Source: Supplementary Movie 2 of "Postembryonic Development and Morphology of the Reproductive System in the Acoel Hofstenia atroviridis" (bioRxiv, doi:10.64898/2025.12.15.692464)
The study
The authors collect the small marine acoel worm Hofstenia atroviridis from tide pools at Misaki, Japan, rear animals from eggs to adulthood in the laboratory, and describe how the reproductive organs form and are built, using histological sections, antibody staining and observations of behaviour.

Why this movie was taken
It is one of two behavioural recordings of mating that accompany the anatomy. It is a single-panel, ordinary colour view of whole live worms, with black bars at both sides. There is no fluorescent marker and no stated treatment; the dark brown is the natural uniform colour of this species. The mouth is at the anterior tip of the body. Laboratory worms were kept in filtered seawater in plastic containers, at 25°C under a 12 h light/dark cycle to induce egg production. Body lengths of the filmed worms, frame interval, playback speed and scale are not stated, and no clock or scale bar is visible in the first and last frames.

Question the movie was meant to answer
How do individual worms behave towards one another when several are together, and what kinds of contact do they make?

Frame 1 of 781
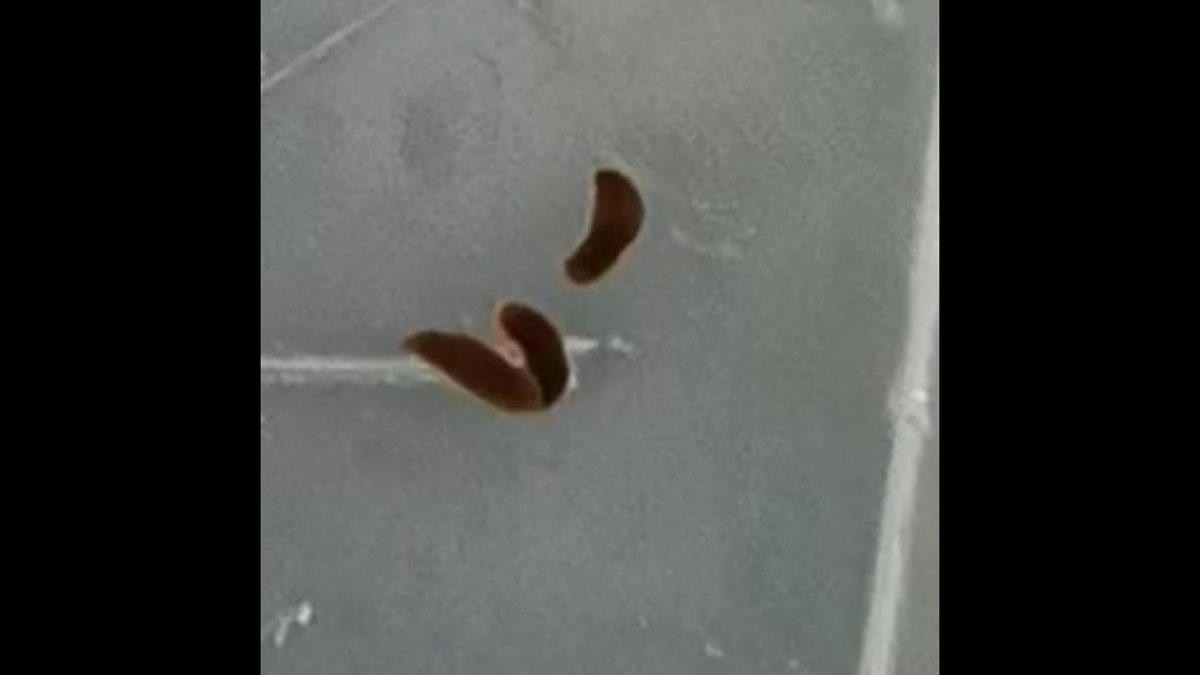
These are three acoel worms, *Hofstenia atroviridis*, soft hermaphrodites in which each animal can make both sperm and eggs. From other work on acoels and *Hofstenia*, they glide on a ciliated epidermis, while body-wall muscle bends, shortens and narrows the body under the control of a body-wide nerve net with a condensed, brain-like part at the front (shown in *H. miamia*, PMC7423668). The mouth opens at the anterior tip. In *Hofstenia* the needle-bearing penis also lies in the anterior body, opening just behind the mouth, and in *H. miamia* sperm are injected through the partner's skin (PMC13004597). So which part of a worm touches its partner matters: a head pressed to a flank could be sensory probing, an attempted bite or a mating attempt. The recording asks how worms approach, touch and part when several share a space.

Two worms are already in contact, meeting near one end in a V and diverging along the rest of their lengths, so this is local contact rather than full side-by-side alignment. The third lies apart, its body flexed by probably unequal muscle contraction along its two sides, with one end towards the pair. Whether it is approaching or leaving cannot be told from one frame, nor can I assign heads with confidence. No organ or sperm transfer is visible, so the contact could be courtship, copulation or a chance collision.

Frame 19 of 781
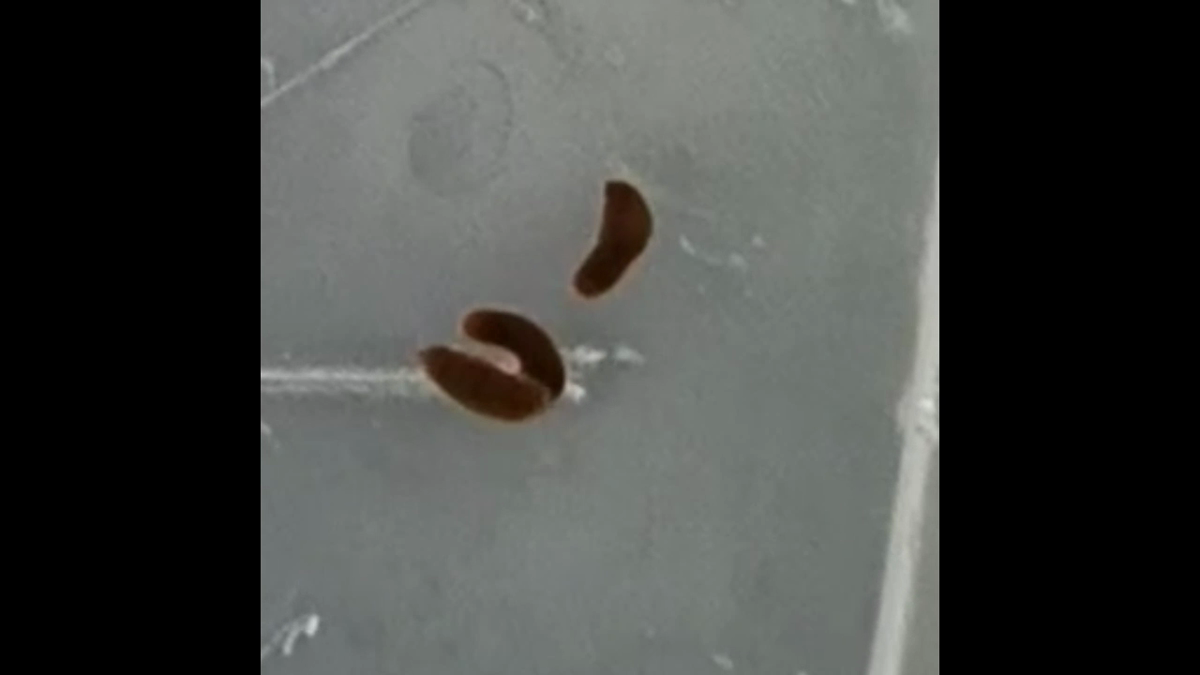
One worm of the pair is folding itself around its partner while the two stay in contact at the shared end. Its free end swings across towards the partner's free end and the body lengthens as it bends, turning the V into a nearly closed loop. Stronger contraction of longitudinal muscle along the inner side would bend the body, and circular muscle squeezing it thinner could extend the end forward. The partner moves little, shortening only slightly, so the bending worm does most of the work.

The reaching end is broad and rounded, while the partner's free end tapers. In *Hofstenia* the rear usually tapers, so a head may be searching near a partner's tail, though neither head is certain. A narrow gap remains between the free ends, and the pale patch there may be only the mark on the container floor, so this is not evidence of copulation. The third worm keeps its bend and position, neither joining nor leaving.

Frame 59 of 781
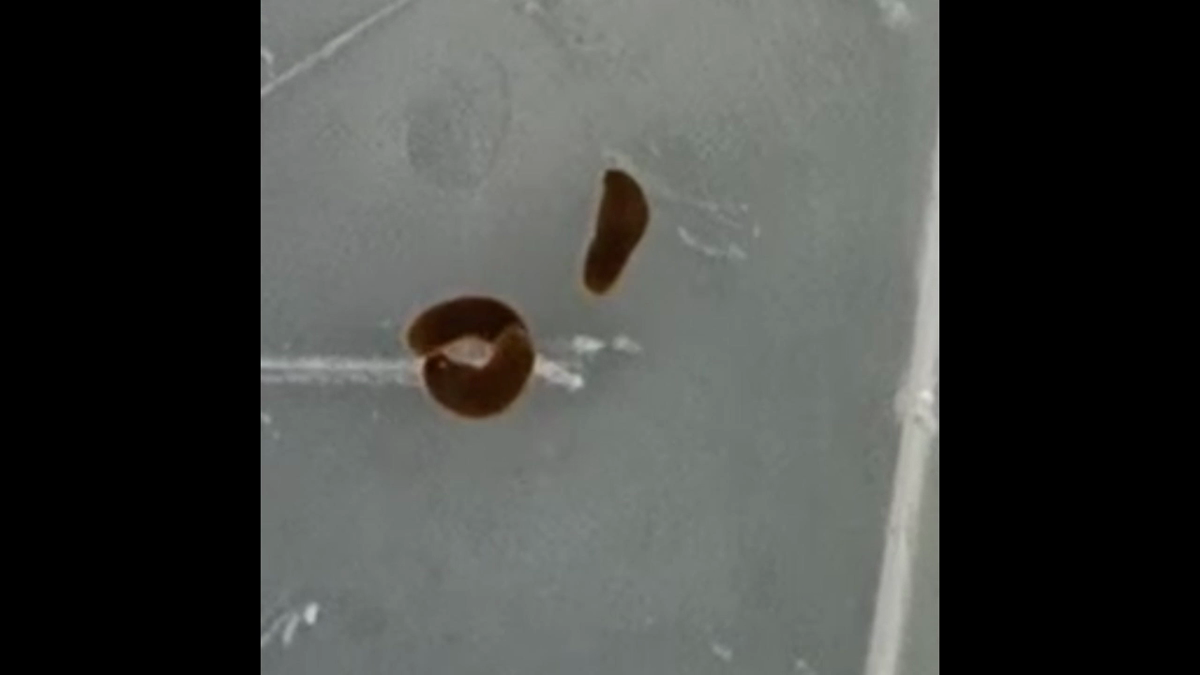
Both worms of the pair are now bending and circling anticlockwise, so the contact has become mutual and the earlier idea that one does most of the work no longer holds. The folding worm's broad end sweeps around to its partner's tapered end, closing most of the gap. The partner, nearly straight before, curls into a C as its opposite end climbs along and partly over the folding worm's rear. That forward creep probably combines ciliary gliding with longitudinal muscle shortening along each inner side.

Since each worm advances with its broad end while the tapered end trails, the leading ends are probably heads, making this a head-to-tail ring. With an anterior male organ, that would bring each worm's copulatory region near its partner's rear, allowing reciprocal mating, but mutual probing or biting would look similar, and no organ or sperm is visible.

The third worm partly straightens by relaxing its bend but stays in place, showing no clear response to the pair.

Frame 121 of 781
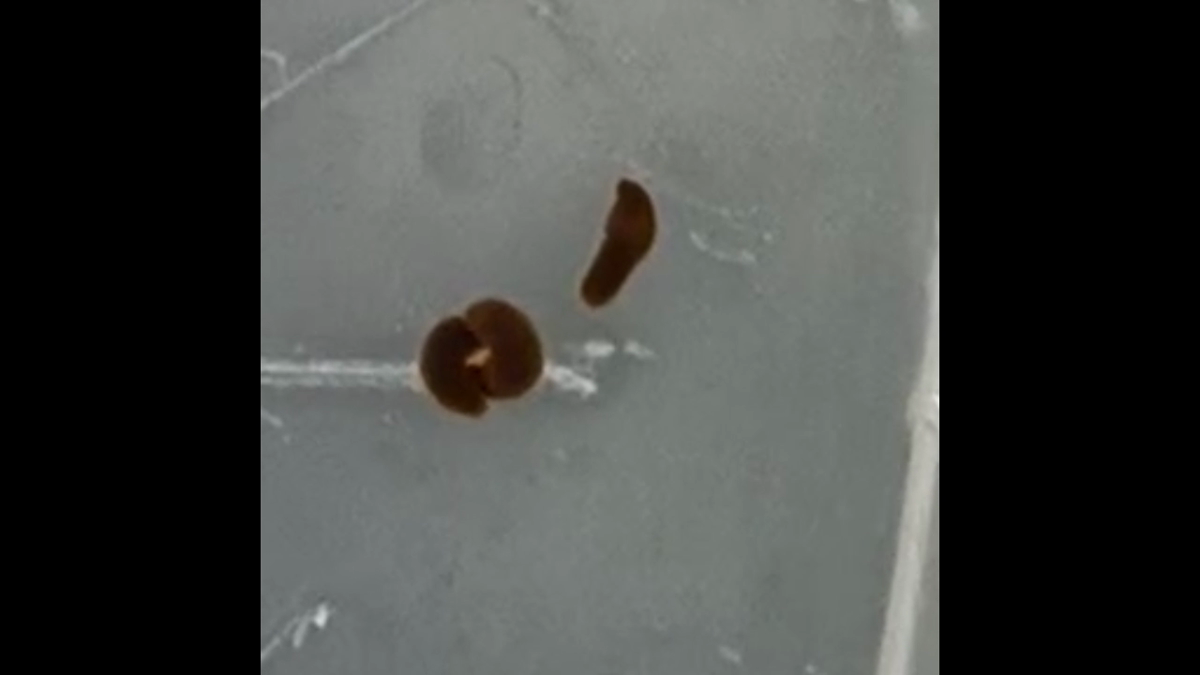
The pair is tightening its head-to-tail ring while turning anticlockwise together, about a quarter turn over the interval. Both probable heads keep travelling along the partner's trailing body: the folding worm's broad end moves from the side of the ring to its bottom, while its partner's climbs to the top and overlaps the other's rear. Both worms become more tightly curled, and the partner looks shorter and broader, shrinking the space between them to a small opening, quickly at first and then more slowly. Longitudinal muscle contraction would do this, because solid, nearly incompressible acoel tissue must widen as it shortens. Cilia probably help drive the turn, since the ring rotates almost in place.

This sustained, reciprocal following makes chance collision less likely and holds each anterior end against its partner's posterior half. It suits mutual courtship or mating, but biting or probing remains possible and no sperm transfer is visible.

The third worm lengthens slightly but does not join.

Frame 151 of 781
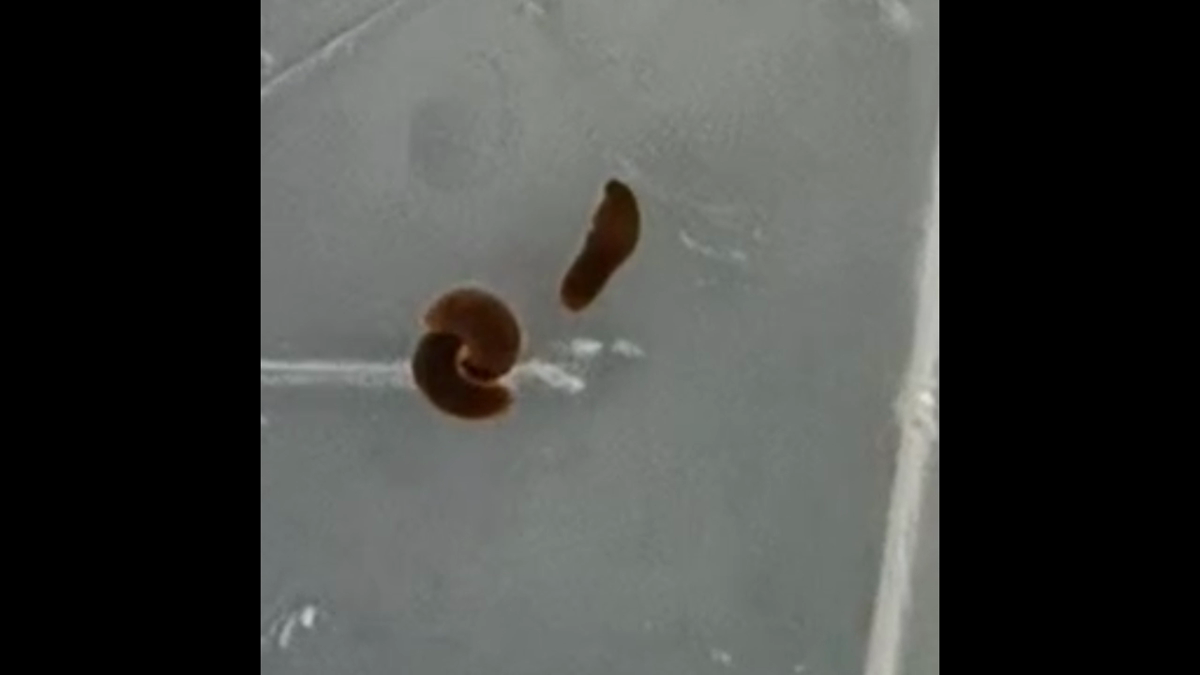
The pair stops closing up and lengthens into two interlocked hooks, while both probable heads keep creeping anticlockwise. Each leading end moves on along the outside of its partner's rear and now stands out slightly beyond the ring, while each trailing end stays tucked inside the other worm's curve. The bodies narrow as they extend, as expected if longitudinal muscle partly relaxes while circular muscle squeezes, with cilia probably still supplying forward drive. The central space does not close but is drawn into a curved slit, so the tightening described earlier has eased.

The change is gradual and nearly matched in the two worms, which supports reciprocal following rather than one worm attacking a passive one. The heads are still sliding, so a copulatory organ firmly anchored in one place seems unlikely at this moment, although brief insertions remain possible and none could be resolved here.

The third worm stays apart, its nearer end extending at most slightly toward the pair.

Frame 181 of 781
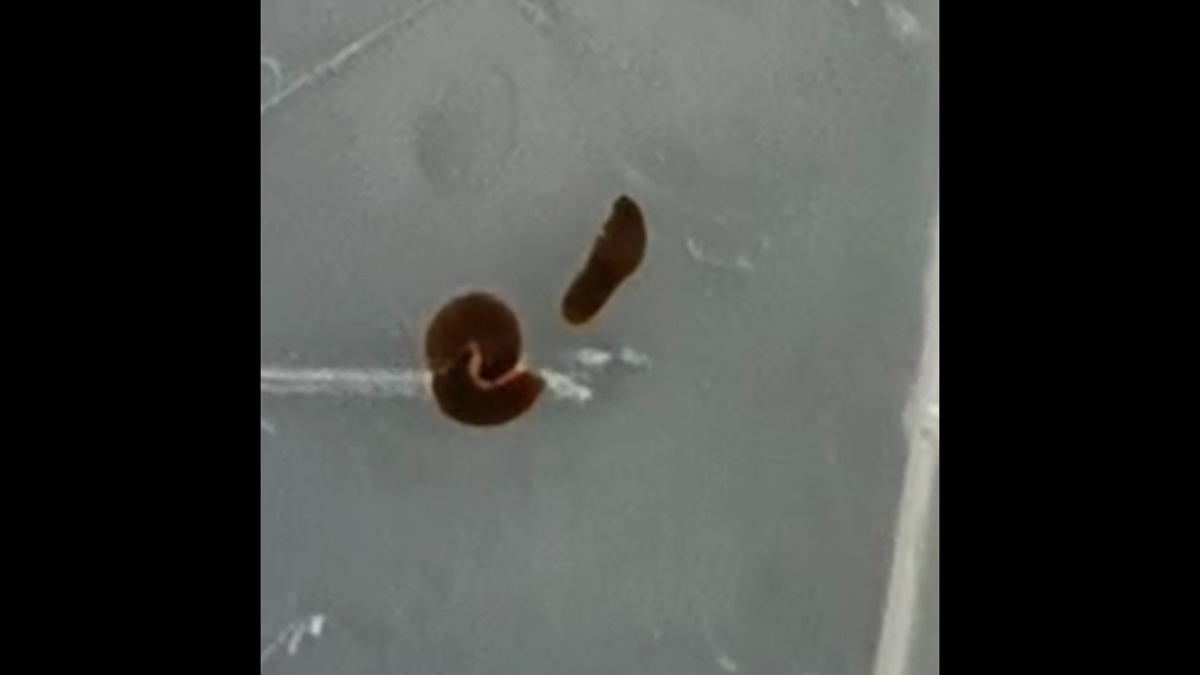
The pair keeps circling anticlockwise, slowly and steadily, through roughly another eighth of a turn, while the fit of the two worms starts to come apart on one side. The partner's probable head slides down over the folding worm's rear and lies flush across it, partly hiding it. The folding worm's head advances around the other side, but its tip points outward, with a small notch between it and the partner's body. The space between them stays narrow at first, then widens again by about a half into an S-shaped slit that runs out to this notch, so the loosening described earlier continues. Easing of longitudinal contraction along the folding worm's inner side would let its front straighten like this, while cilia probably keep the ring turning.

The contact is therefore reciprocal but not perfectly matched: one anterior end is pressed against its partner while the other seems partly free. If copulation is under way, it need not be simultaneous in both, though the hidden undersides could tell otherwise.

The third worm stays apart but is not quite still. Against nearby container marks its nearer end creeps towards the pair by several per cent of its body length.

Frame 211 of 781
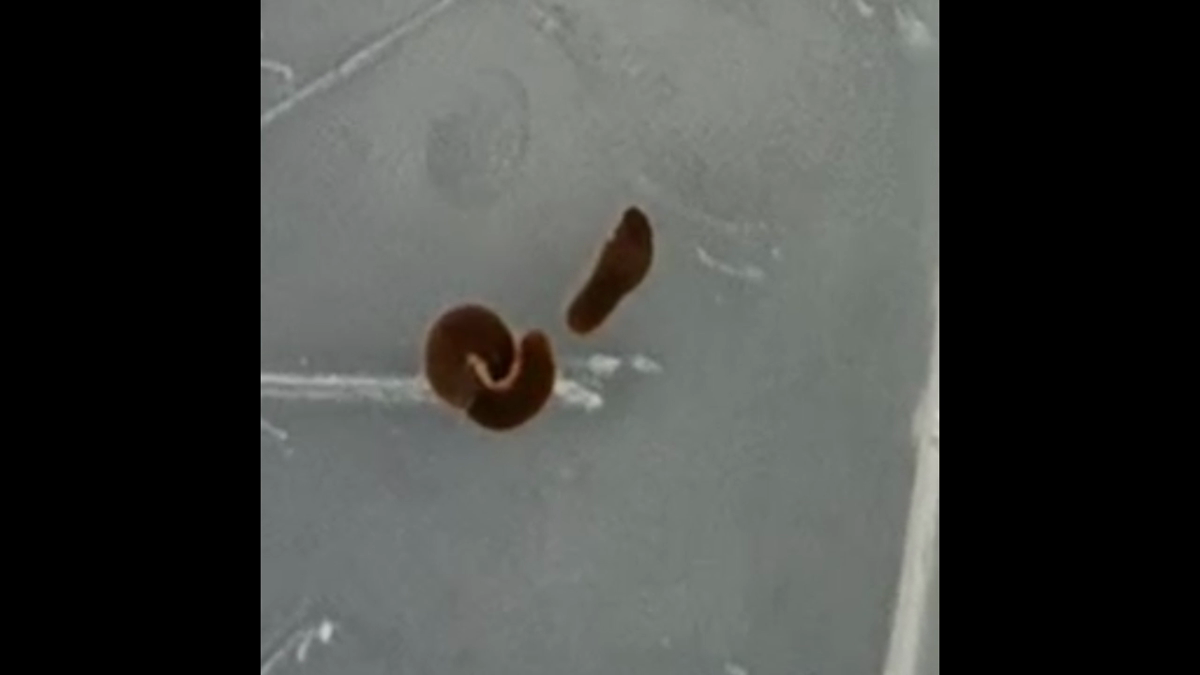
The pair's asymmetry is growing as both worms keep circling anticlockwise through roughly another eighth of a turn. The partner's probable head stays flush over the folding worm's rear and slides steadily further along it, hiding more of the body. The folding worm's head instead curls upward and lifts away from its partner's flank, so the narrow slit opens outward into a hooked channel. Its tip changes from pointed to blunt early on, then extends as a narrow, rounded lobe. Longitudinal muscle shortening along the inner side probably makes this bend, with circular muscle narrowing the tip.

The free head looks more like searching than biting or copulating, at least at its tip. The covered contact remains the better candidate for mating, although it is still sliding and could equally be probing; its underside is hidden.

The lifted head now points toward the third worm without touching it. The gap between them roughly halves, mostly because this head reaches out, but the third worm also keeps creeping towards the pair by a few per cent of its length. It is approaching very slowly rather than waiting.

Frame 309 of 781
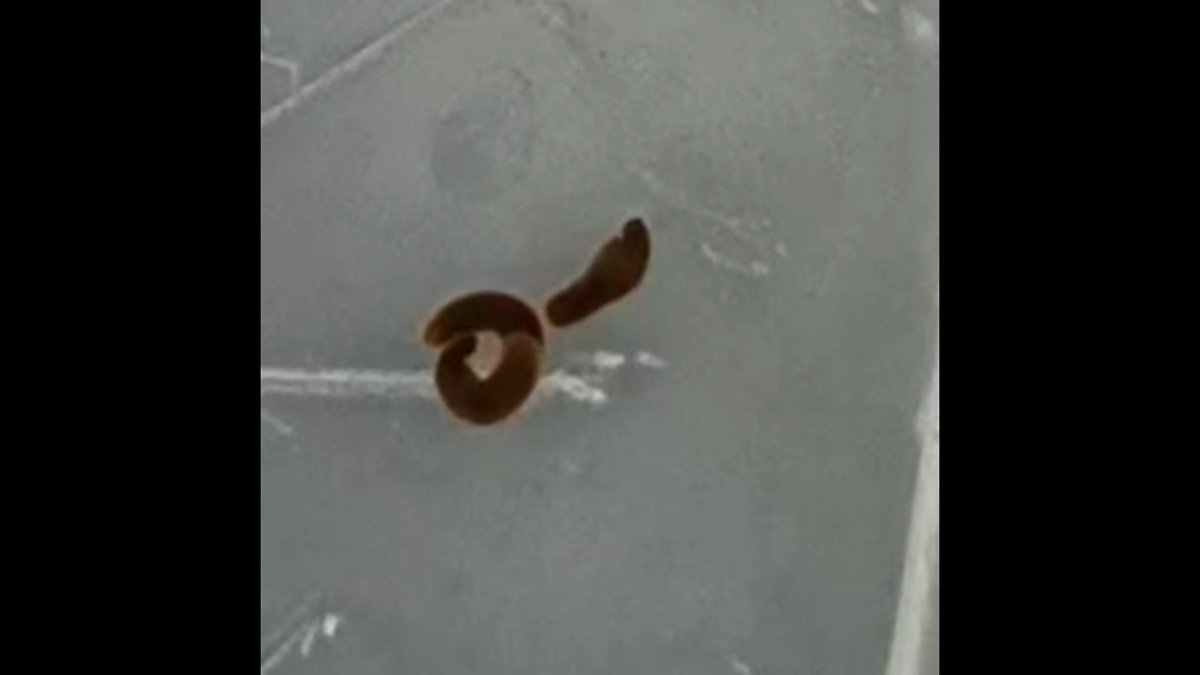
The pair stays in its ring and keeps turning anticlockwise, about a third of a turn at a fairly steady pace. The folding worm's free head first stretches upward, then bends over and comes down along the outside of its partner's curled rear, so its lift towards the third worm was a passing reach, not the start of separation. Extension by circular muscle followed by one-sided longitudinal shortening would produce this sequence. The partner's head remains laid over the folding worm's rear while being carried from the bottom of the ring to its side. Late on, the inner curves loosen and the slit opens into a teardrop-shaped space. Renewed contact by both anterior ends supports mutual courtship or mating, though no organ or sperm is visible.

The third worm's slow approach becomes plain. Its nearer end advances towards the pair by about a fifth of its body length and its axis swings by some 14 degrees, while its far end follows by about half as much and its length stays the same. The whole animal is therefore gliding in and turning, probably on its cilia, rather than stretching from a fixed rear. Chemical or touch cues may draw it, but a tiny gap seems to remain, so I cannot call this contact.

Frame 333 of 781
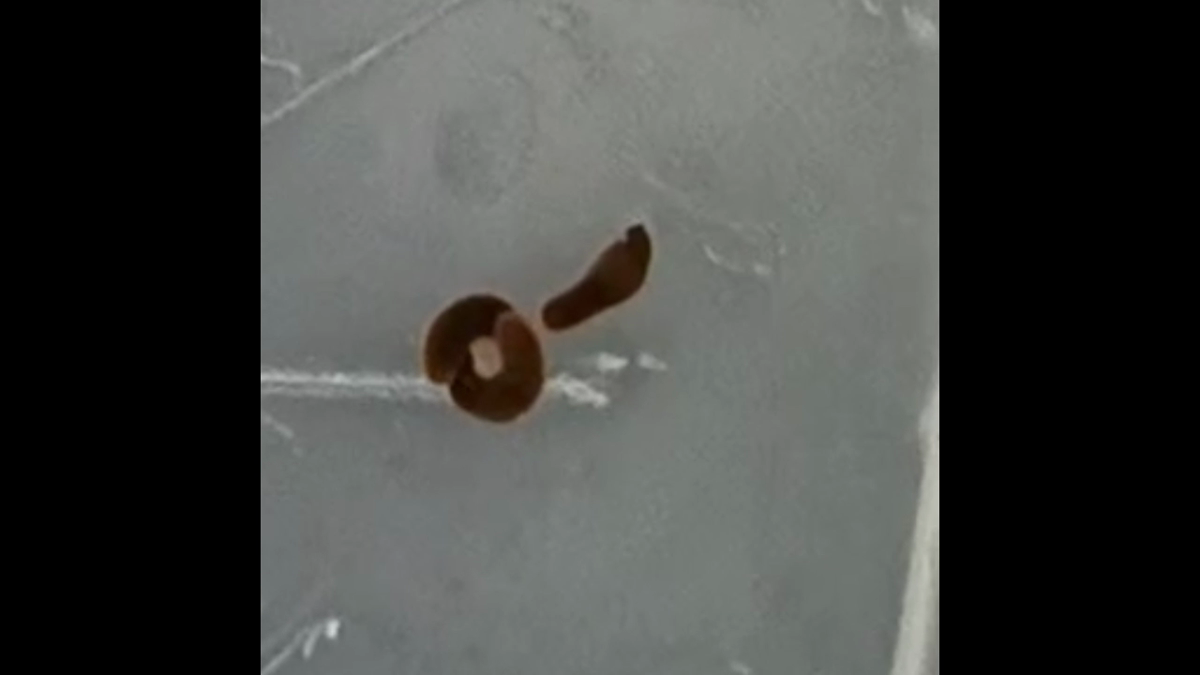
The pair is drawing back into a compact ring, and both probable heads now lie flush against the other worm's rear. The folding worm's head slides down around the outside of its partner's curled rear, closing the notch between them to a narrow seam. The partner's head climbs further up over the folding worm's rear, keeping its overlap. The ring turns anticlockwise by roughly a tenth of a turn at a steady pace. The teardrop space becomes a smaller, rounded opening. Longitudinal muscle along each inner side probably restores the curl while cilia drive the turn.

The earlier asymmetry, with one head held and one free, has largely gone. This nearly matched hold favours reciprocal courtship or mating over one-sided attack, but the contact surfaces are hidden, so insertion cannot be confirmed.

The third worm keeps creeping in at its earlier slow rate, its nearer end gaining about a twentieth of its body length. A narrow gap remains because the side of the ring draws in at the same time. The pair's circling shows no sign of being disrupted by this neighbour.

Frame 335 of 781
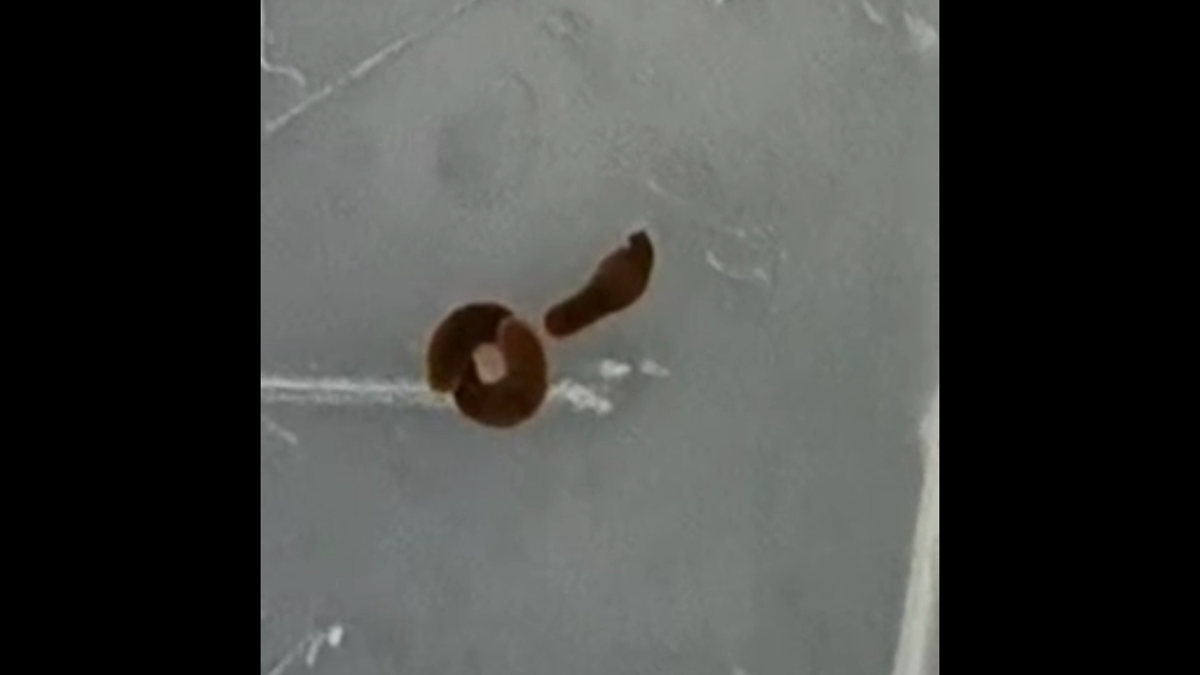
The three worms hold their arrangement over this very short interval. The pair keeps its compact head-to-tail ring, with one probable head laid over its partner's rear, the other flush along the outside, and the small central opening unchanged. The slight displacement of all three animals is shared with the container marks, so it is not gliding.

Longitudinal muscle along each inner side is probably still holding the curls, but two frames are too few to tell whether the slow circling has paused or the heads have become anchored. The stillness therefore adds no evidence for copulation over probing.

The third worm also keeps its posture, its nearer end still separated from the ring by a narrow gap. It has neither made clear contact nor withdrawn, and so short an interval cannot show whether its slow approach continues.

